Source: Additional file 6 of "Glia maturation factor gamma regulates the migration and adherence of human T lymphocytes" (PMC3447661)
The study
The authors use shRNA to lower GMFG, a protein linked to remodelling of branched actin, in human T cell lines and in IL-2 dependent T cells grown from the blood of healthy donors. They then compare the migration and adhesion of these cells with controls.

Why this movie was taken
It is the control for a set of clips of GMFG knockdown cells (Additional files 2 to 5). It shows primary human T lymphocytes on a fibronectin-coated surface. The caption says only "control"; in the matching tracking experiment the controls carried a non-silencing construct. Whether the chemokine SDF1 was added in this clip is not stated. The image is a single grey panel that looks like transmitted light with relief contrast; no fluorescent marker is mentioned. There are 151 frames; no clock or scale bar is visible in the frames seen, and the frame interval is not given.

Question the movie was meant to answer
How do control T cells behave on fibronectin over time, in shape, attachment and position?

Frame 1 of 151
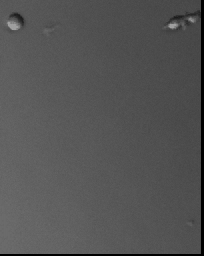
These human T lymphocytes are sitting on fibronectin in at least two different states of attachment. One cell is a smooth sphere with strong relief shading and no visible protrusion, so its cortex is probably under even tension and it has little contact with the substrate. At the opposite side, an elongated, irregular body tapers to a point and has two thick regions. It could be one polarised cell with a front and a trailing uropod, or two cells touching; a still cannot show which end leads.

T cells are known to grip fibronectin through the integrins α4β1 and α5β1. Arp2/3-branched actin pushes out a thin leading edge, while myosin II squeezes the rear and helps peel off old adhesions. In other work GMF proteins prune these branches, recycling actin so that protrusions can be remodelled. As controls, these cells should keep normal GMFG, and they set the baseline for how cells with less of it spread, hold on and let go.

The faint, flat patch near the round cell might be a thin cell, a remnant or debris. Most of the fibronectin is empty, so a cell that crawls will have open surface with few neighbours to deflect it.

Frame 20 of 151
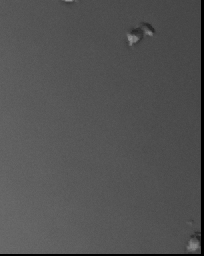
The two-lobed T cell, or pair, is crawling by repeatedly remodelling its front. The end that tapered at the start leads: it flattens, throws out irregular ruffles and rounds up again, while the smaller lobe follows, together covering about one body length or more. This answers which end leads. A cell with a trailing uropod fits, but two adhering cells remain possible. Branched actin is probably rebuilding the front while myosin pulls the rear along; neither is visible here.

The round cell also moves, leaving the field without polarising, so it is probably weakly held and rolling or drifting. The faint patch travels farther and changes shape, making it less likely to be a fixed remnant; it may be a thin crawling cell or loose material. A small fixed speck argues against stage drift, but the largely shared direction leaves gentle flow or a common cue possible. Another T cell enters beside that speck and changes shape as it moves past.

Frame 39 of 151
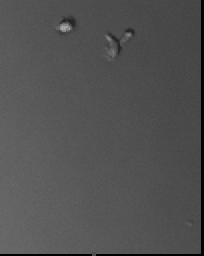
The two-lobed T cell advances in steps, front first and rear second. It makes little headway at first, then its front branches into several protrusions and moves ahead while the rear knob lags on a stretched neck. The front next spreads into a thin-edged crescent as the knob catches up. Branched actin is probably widening the front while adhesion holds the rear until myosin contraction frees it. The knob never makes protrusions of its own, so a uropod on one cell now fits better than a pair, though the thin neck does not prove it.

Another T cell entering at the edge elongates, turns angular, then rounds up and nearly stops, perhaps because its protrusions retract faster than they form. The cell near the fixed speck leaves roughly the way the round cell and the faint patch had drifted, so gentle flow may have helped carry it. One cell staying put while others move shows that any flow does not carry every cell: these control cells appear to switch individually between holding on, crawling and pausing.

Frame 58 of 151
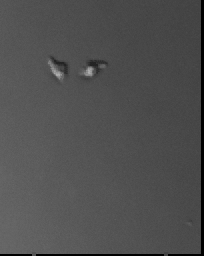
The paused T cell starts moving again while its neighbour, which had been advancing, stalls. For nearly two-thirds of the interval the paused cell keeps changing shape but barely moves, so its cortex stayed active. It then stretches out and travels nearly two body lengths, at first moving broadside to its long axis. Probably branched actin came to dominate along one wide edge, with enough integrin grip to turn protrusion into movement; but it moves roughly the way loose material drifted earlier, so a cell that loosened its grip and slipped along with gentle flow is also possible.

The knobbed cell first reels in its long neck, spreads a fan-shaped front and moves on with the knob close behind. It then pushes out a bent lobe, withdraws it and forms a new protrusion toward its neighbour, while the knob hardly shifts. This looks like a front testing directions, with myosin or actin turnover removing the unsuccessful lobe. No contact is visible, and the direction may be chance.

The persistent knob further supports a uropod. One cell stalling as the other speeds up shows that the two hold the surface independently, but it does not exclude flow, because a firmly held cell can resist what a loose one follows.

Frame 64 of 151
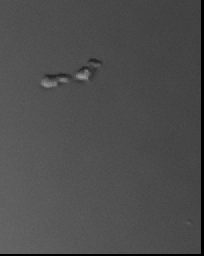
The formerly paused T cell stops crawling broadside and reorganises its front-rear axis. The slanted, elongated cell first ruffles at one end, then smooths and shortens, and turns as it shifts by roughly half a body length. It ends with one broad end and a narrow lobe facing its neighbour. Branched actin has probably become concentrated away from the lobe, with myosin gathering membrane and cytoplasm into a new uropod. The lobe grows late while the broad end hardly advances, so it could instead be a protrusion toward the neighbour.

The knobbed cell resumes a modest advance, its small front extension changing shape as the body moves closer. Its knob follows at a nearly constant distance, but swings out of line on a very thin neck. That fits a tethered uropod, although a second attached cell is still not excluded.

The gap has narrowed without clear contact, so attraction or contact guidance remains speculative.

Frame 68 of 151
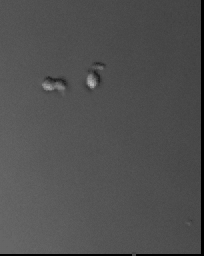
The knobbed T cell loses its forward gain, snaps back to its rear and re-extends along a new axis. Its front ruffles broadly toward the neighbour, then within one frame the body recoils over the knob, which barely moves. The body next re-extends away from the knob, turned from its former line, on a neck that thins again. Front adhesions probably let go while the knob held, so myosin tension drew the body backward, and branched actin then rebuilt a front elsewhere; whether that front will carry the cell onward is not yet clear. The knob thus acts as an anchor here, as a sticky uropod could, though an attached partner cell could do the same.

The neighbour's broad end stays put while its narrow lobe swings, shortens and re-forms thicker with a faint spike. That remodelling makes my earlier new-uropod reading less likely and an exploratory protrusion more likely.

The gap has widened again, weakening the case for attraction. The recoil could be a repulsive response, but no contact is visible.

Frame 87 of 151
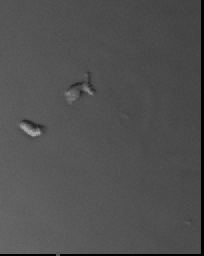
The knobbed T cell resolves a competition between fronts. Its body first broadens and narrows beside a nearly stationary knob, then rounds up and moves away with the knob trailing. Next it splits into a thin, flat lobe and a thicker ridge. The body ends up in the flat lobe, while the ridge shrinks into a side branch at the rear. Branched actin and grip probably favoured one lobe while myosin emptied the other. The knob, now drawn out into a strand, looks more like a uropod or tail than a partner cell.

The neighbour withdraws its lobe early, supporting an exploratory protrusion. After reshaping nearly in place, it elongates and travels about two body lengths, mostly end-first in one burst, then swings its axis round.

The gap widens, further weakening attraction. During the burst a faint loose speck crosses the open surface in the same direction about twice as fast, then slows abruptly, as if it had settled into slower fluid near the fibronectin. Gentle flow is therefore possible again and may have helped the burst. Both cells still differ in pace and reshape actively, so crawling probably contributes as well.

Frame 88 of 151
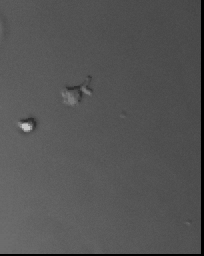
The neighbouring T cell pulls in its trailing end and rounds up within one frame, while the knobbed cell keeps flattening its chosen front. The neighbour's leading end barely moves, so its short shift comes mostly from the opposite end being drawn in. The sharper relief suggests that it is thicker and less spread. Rear adhesions probably let go and myosin II drove the cytoplasm forward; a general loss of grip is also possible, but that should have drawn in both ends.

The knobbed cell's front widens into a thin, ragged-edged sheet and gains a little ground, probably because branched actin is pushing several parts of the edge at once. Its side branch slides a short way after the front, so it is not firmly anchored. The tail strand shortens slightly and swings, with its tip edging toward the body, which fits a rear under tension that is slowly releasing. Front extension and rear release are therefore out of step between the two cells.

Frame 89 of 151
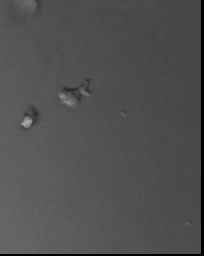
The knobbed T cell keeps releasing its rear while its front thickens and still advances. Its tail tip is drawn toward the body and the strand becomes short and hooked, and the side branch again slides along with the body. Myosin II is probably pulling in the rear as adhesions loosen. The ragged sheet gathers into brighter ridges at its edge, fitting ruffles where branched actin lifts membrane that has not gripped.

The neighbour's rounding proves brief: it pushes out a thin lobe on the side facing the knobbed cell, while its opposite edge draws back. Its cortex has quickly become polarised again, though the lobe may be a new front or a stretched rear.

A large, blurred, rounded body, perhaps a floating cell, now lies at the field's edge. A faint blur at a different edge one frame earlier is probably another body, because joining the two would need a long jump against the way loose material has drifted. Neither yet says anything about how the attached cells move.

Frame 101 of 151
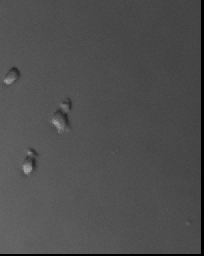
The knobbed T cell turns by splitting its front. Its broad sheet breaks into two opposed lobes; the one along the old heading thins and withdraws while the sideways one fills and becomes the new ruffled front. Branched actin probably lasted longer in the winner, while myosin emptied the loser. The tail strand then gathers back into a compact knob that follows the body.

The neighbour absorbs its thin lobe, reshapes nearly in place, then ruffles on one side and advances, leaving a pinched knob behind. Since it had no visible partner, one T cell can form such a knob, so a uropod is now the stronger reading for the first cell too.

A third cell, probably the blurred floating one, comes into focus, slows abruptly and elongates, which fits landing and integrin capture.

A faint loose speck drifts the same general way, so gentle flow is possible again, though the stalls and ruffled fronts still indicate active crawling.

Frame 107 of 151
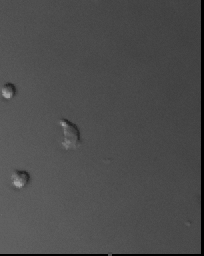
The middle T cell draws its knob back into the body while building a new, thin front. The pinched neck fills and widens until body and knob form one continuous taper. The front meanwhile spreads sideways, briefly sends out several points and ends as a ruffled sheet on a bent body. Branched actin is probably widening the front as the rear contracts and cytoplasm flows through the neck. This continuity favours a uropod on one cell over an attached partner.

The lower cell also absorbs its knob but becomes compact and lumpy, so a similar rear retraction need not lead to spreading. The third cell rounds into a smooth sphere yet keeps moving by about one diameter, which weakens my earlier reading of firm integrin capture.

All three cells and the faint loose speck shift broadly the same way while the fixed speck stays put. Gentle flow or a shared cue is therefore more plausible, and displacement alone no longer proves crawling. The middle cell's sideways turn and changing front still indicate active motility.

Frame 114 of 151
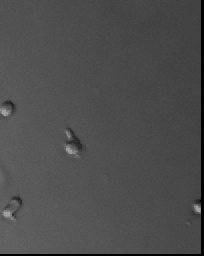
The middle T cell keeps switching between pinching off its rear and refilling it. Its ruffled front collapses within one frame, and a knob separates again at the same end. The body sends out angular points, the neck fills to a smooth taper, then it narrows once more beside a small, thin front lip. Myosin II probably squeezes cytoplasm forward in pulses; actin rebuilds the front each time, but for little net gain.

The lower cell repolarises out of its compact state, extending a lobe, constricting behind it and stretching into a rod with a forked front as it moves about one and a half diameters.

The round cell stays spherical, shifts about one diameter, then almost stops as two loose specks also slow. A blurred, probably floating body appears to sweep the same way much faster. Gentle flow is now the likelier cause of the shared drift, especially for the sphere, while the shape changes show the other two cells remain active. Another T cell begins to enter near the fixed speck.

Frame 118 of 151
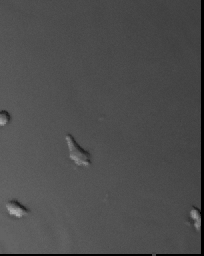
The middle T cell turns its pinched, compact form back into a spread wedge, with the front leading and the rear following. Its front flattens and ruffles first while the rear tip holds. The neck then refills into a straight taper, and only later does the rear shift slightly as the front edge tilts sideways. Branched actin is probably widening the front while integrin grip delays rear release. The knob again becomes a continuous tail, supporting a uropod.

The lower cell abandons its forked front, draws it in and shortens. It then grows a point on the side facing the middle cell, so its long axis turns by roughly a right angle with little net travel. Myosin contraction and actin turnover probably cleared the old front; whether the new point will lead is unclear.

The sphere drifts on without polarising, more slowly than the loose specks, as a weakly held cell in gentle flow might. A cell at the opposite edge changes from rounded to lobed near the fixed speck, suggesting renewed protrusion, although part of it lies out of view.

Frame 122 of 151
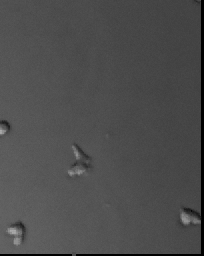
The middle T cell begins to turn as one corner of its wedge-shaped front takes more of the body. The front first spreads between two corners, then one sprouts a small lobe and the cell becomes Y-shaped. That lobe thickens as the opposite arm shrinks without disappearing, leaving a narrow waist between the new front and the thick tail. Branched actin is probably stronger in the new lobe while myosin starts to empty the other arm, but the choice is not yet final. The tail shortens and follows only modestly, suggesting slow release.

The lower cell first absorbs the point facing the middle cell, so that point does not become its front. It rounds up, then notches into two lobes on other sides while shifting about one body length, mostly in the shared drift direction.

The cell by the fixed speck crawls farther into view across that drift, broadening as it comes, which is stronger evidence of active motility. The sphere creeps along the drift while blurred, probably floating bodies sweep the same way far faster, as expected if gentle flow is quicker above the surface.

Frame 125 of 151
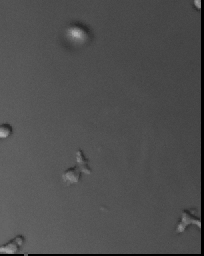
The middle T cell reopens the contest between its fronts before one side gains most of the body. Both arms first spread into a T, then a crescent behind an already ruffled edge; within the last frame one lobe broadens while the other shrinks to a side branch and the waist between them narrows. Probably branched actin persists on the winning side while myosin empties the other arm; the tail shortens only modestly, so the rear still limits progress.

The lower cell merges its two lobes into a compact wedge, then stretches into a rod with a tapered rear. Its long axis lies oblique to the shared drift, which fits active repolarisation.

The cell at the opposite edge thins from a solid wedge into diverging arms with a hollow between them, gaining little ground: competing protrusions without a clear winner.

A blurred, rounded cell sweeps in along the drift by more than a diameter in one frame, again suggesting flow above the surface.

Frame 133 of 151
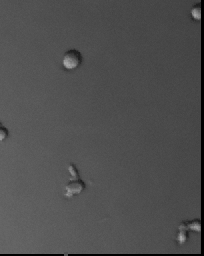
A floating T cell has probably settled onto fibronectin and lost most of its speed. The blurred body comes into focus as a sphere after one fast step, then covers only about half a diameter over the remaining frames, at a pace like the sphere entering at the opposite corner. That fits gentle flow that is slower near the surface, perhaps with early integrin contact. It shows no spreading, so firm capture is unproven.

The middle cell moves front first, rear later. Its side branch is absorbed and a thin sheet spreads on that same side, stretching the body across a nearly fixed tail. The body then shortens, ruffles ahead and advances about half a body length while the tail slides after it on a narrowed neck. Rear adhesions probably released under myosin tension, although the shared drift may add to the displacement.

The cell at the edge extends one arm to a point, then draws it back into a thick, pinched lobe: probing without a lasting front. The lower cell leaves the field.

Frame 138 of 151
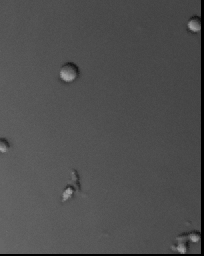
The middle T cell contracts, then restarts a narrower front while its tail resists. Its broad ruffled body gathers into a compact ball within two frames, then pushes out a blunt, lumpy lobe away from the tail. The tail thins into a flat strand joined by a barely visible neck, its tip moving only about half as far as the other cells. Myosin II probably bundled the body before branched actin restarted the front, with residual grip holding the strand; detachment of a membrane remnant is possible but not shown.

The central and corner spheres stay unspread. The lobed cell by the fixed speck keeps two lobes as their bridge thins and one forks. The half-hidden sphere at the opposite edge pushes out a lobe, then compacts again, so a cell that had long been round is probably starting to repolarise.

Those four cells shift by nearly the same distance, a little over half the central sphere's diameter, although they differ in shape. The fixed speck reappears in its old place from beside the lobed cell, with the same relief shading as the cells, so it probably lies on the surface and stage drift is unlikely. A shared push by flow on loosely held cells fits better; the middle cell's lagging tail then marks its own grip.

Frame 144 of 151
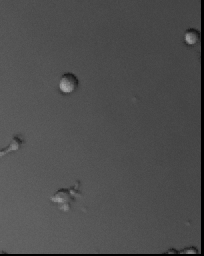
The middle T cell spreads again from its bundled state by setting up several fronts at once. Its lumpy body flattens into lobes on both sides of the strand's base, then one broad, ruffled lobe takes most of the body and splits at its edge. Branched actin probably drives this spreading, while cytoplasm enters the winning lobe. The strand stays joined as it shortens to a thin, kinked remnant, which argues against detachment. Its tip now keeps pace with the spheres, so the clear lag behind the shared motion has gone.

The cell at the opposite edge turns from a rounded cap into a flat-fronted body on a narrow stalk, entering across the drift. It occupies the place of the half-hidden sphere without a gap, so a drifting sphere has probably switched to a polarised crawler: spherical shape need not be permanent. The stalk fits a stretched rear, although part of the cell was out of view.

Both remaining spheres stay unspread and drift equally slowly, while a faint speck travels the same way about six times faster. Uniform stage drift cannot explain that difference, so flow remains the better reading.

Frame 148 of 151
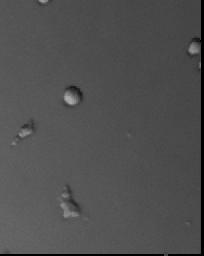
The T cell that entered at the side edge crawls against the shared drift. Its body gains almost one sphere diameter while both spheres shift about half to two-thirds of a diameter the other way, so neither passive flow nor stage drift explains its progress. Its tail swings from side to side, shortens, then extends again as a new pointed front forms. A stretched, anchored rear now seems less likely than a loosely held uropod, with branched actin and integrin grip at the front pulling it along.

The middle cell resolves its competing fronts. Its side lobe shrinks while the lower lobe becomes a broad, ruffled edge, and the strand thickens into a beaded, tapering tail. Myosin probably empties the losing arm as actin sustains the winner, whose front advances along the drift but less far than the spheres.

The spheres stay largely unspread; a faint speck moves nearly three times as far, which again fits flow.

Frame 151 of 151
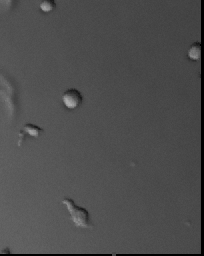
The middle T cell turns its broad front into a polarised, advancing spindle and releases its tail. The front first narrows to one oblique end, the beads in the tail merge into a continuous taper, then the body broadens behind the new front. Myosin contraction probably streamlined the body while branched actin persisted at that end. Front and tail tip advance by similar amounts, a little over half the central sphere's diameter and at least twice as far as any sphere, so crawling adds to the drift.

The side-edge cell pulls in its upstream spike, rounds and repolarises across the drift, its thin tail swinging behind like a loosely held uropod.

The central sphere slows, then nearly stops while the other two keep drifting. Early integrin capture is possible, but it shows no spreading; the difference also argues against stage drift alone. A large blurred body entering far faster than the spheres again fits flow above the surface.

Overall, these control cells grip, probe, turn and release repeatedly, but displacement alone overstates their motility.

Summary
A T cell crawls by extending a front, gripping fibronectin, and contracting and freeing its rear. Branched actin, integrins and myosin II probably do this work, though none is labelled. The frame interval is unknown, so times are frame numbers.

One knobbed cell, the same throughout, crosses much of the field. From frames 1 to 58 it advances in steps, its front leading and its knob lagging. Around frame 66 the body recoils onto the nearly stationary knob, then re-extends. From 83 to 125 it turns repeatedly by splitting its front: one lobe takes most of the body while the other shrinks. Its rear pinches off and refills (101–118), becomes a thin strand (138–144), then merges into a tapered spindle that advances with its tail (151). Its neighbour alternates between pausing, rounding and moving before leaving by frame 133.

A floating cell lands (89–97), rounds up and drifts as a sphere, then probably repolarises at the edge (134–144) and crawls against the drift (144–148). Other spheres arrive later and do not spread. Several cells nearly stop together (125–132) and move on together (133–138), while faint specks go the same way, often faster. A fixed speck that seems to lie on the surface stays put, so pulses of gentle flow are likelier than stage drift.

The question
The movie answers this partly. Shape is clear: active control cells keep switching between compact, lobed, branched and tapered forms (68, 107, 125, 151), and even a sphere can probably become a crawler (134–144), while other spheres stay round to the end. Attachment is only inferred, from rears that lag, recoil or release (66, 138–151); no adhesion is visible. Position changes greatly, but drift contributes, so displacement alone overstates crawling. The best evidence for active movement is the upstream cell (144–148), and the middle cell advancing while a nearby sphere stands still (125–132) and outpacing the spheres (151). Few cells, no scale or frame interval, unknown SDF1 and no knockdown cells in this clip prevent measuring speed or judging what GMFG does.

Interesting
1. Turning follows competition between fronts (83–101, 121–125). Two lobes may compete for actin regulators or membrane, with tension suppressing the loser. I am confident of the splitting, but not of the mechanism. Image F-actin, Arp2/3 and membrane tension during turns, then inhibit Arp2/3 or myosin II.

2. The rear knob is a reversible compartment that can hold the body back (66, 101–118, 138–151). It may be a sticky uropod whose release sets the pace of crawling. One cell rather than an attached pair is likely, but unproven. Label membrane, nucleus, CD44 or phospho-ERM and active integrin; use traction microscopy or block α4 and β1 integrins separately.

3. One sphere probably switched to crawling, and upstream (134–148), while others stayed round (151). Spheres may be newly settled, less activated or dying; this switch argues that not all are dying. It happened partly out of view, so identity is likely but not certain. In other work T cells tend to crawl upstream on the LFA-1 ligand ICAM-1 and downstream on the α4β1 ligand VCAM-1 (PMC10651737), so a short upstream run on fibronectin may be chance. Follow spheres longer in a wider field with viability and active-integrin probes, using surface-fixed beads and controlled flow to separate drift from capture.

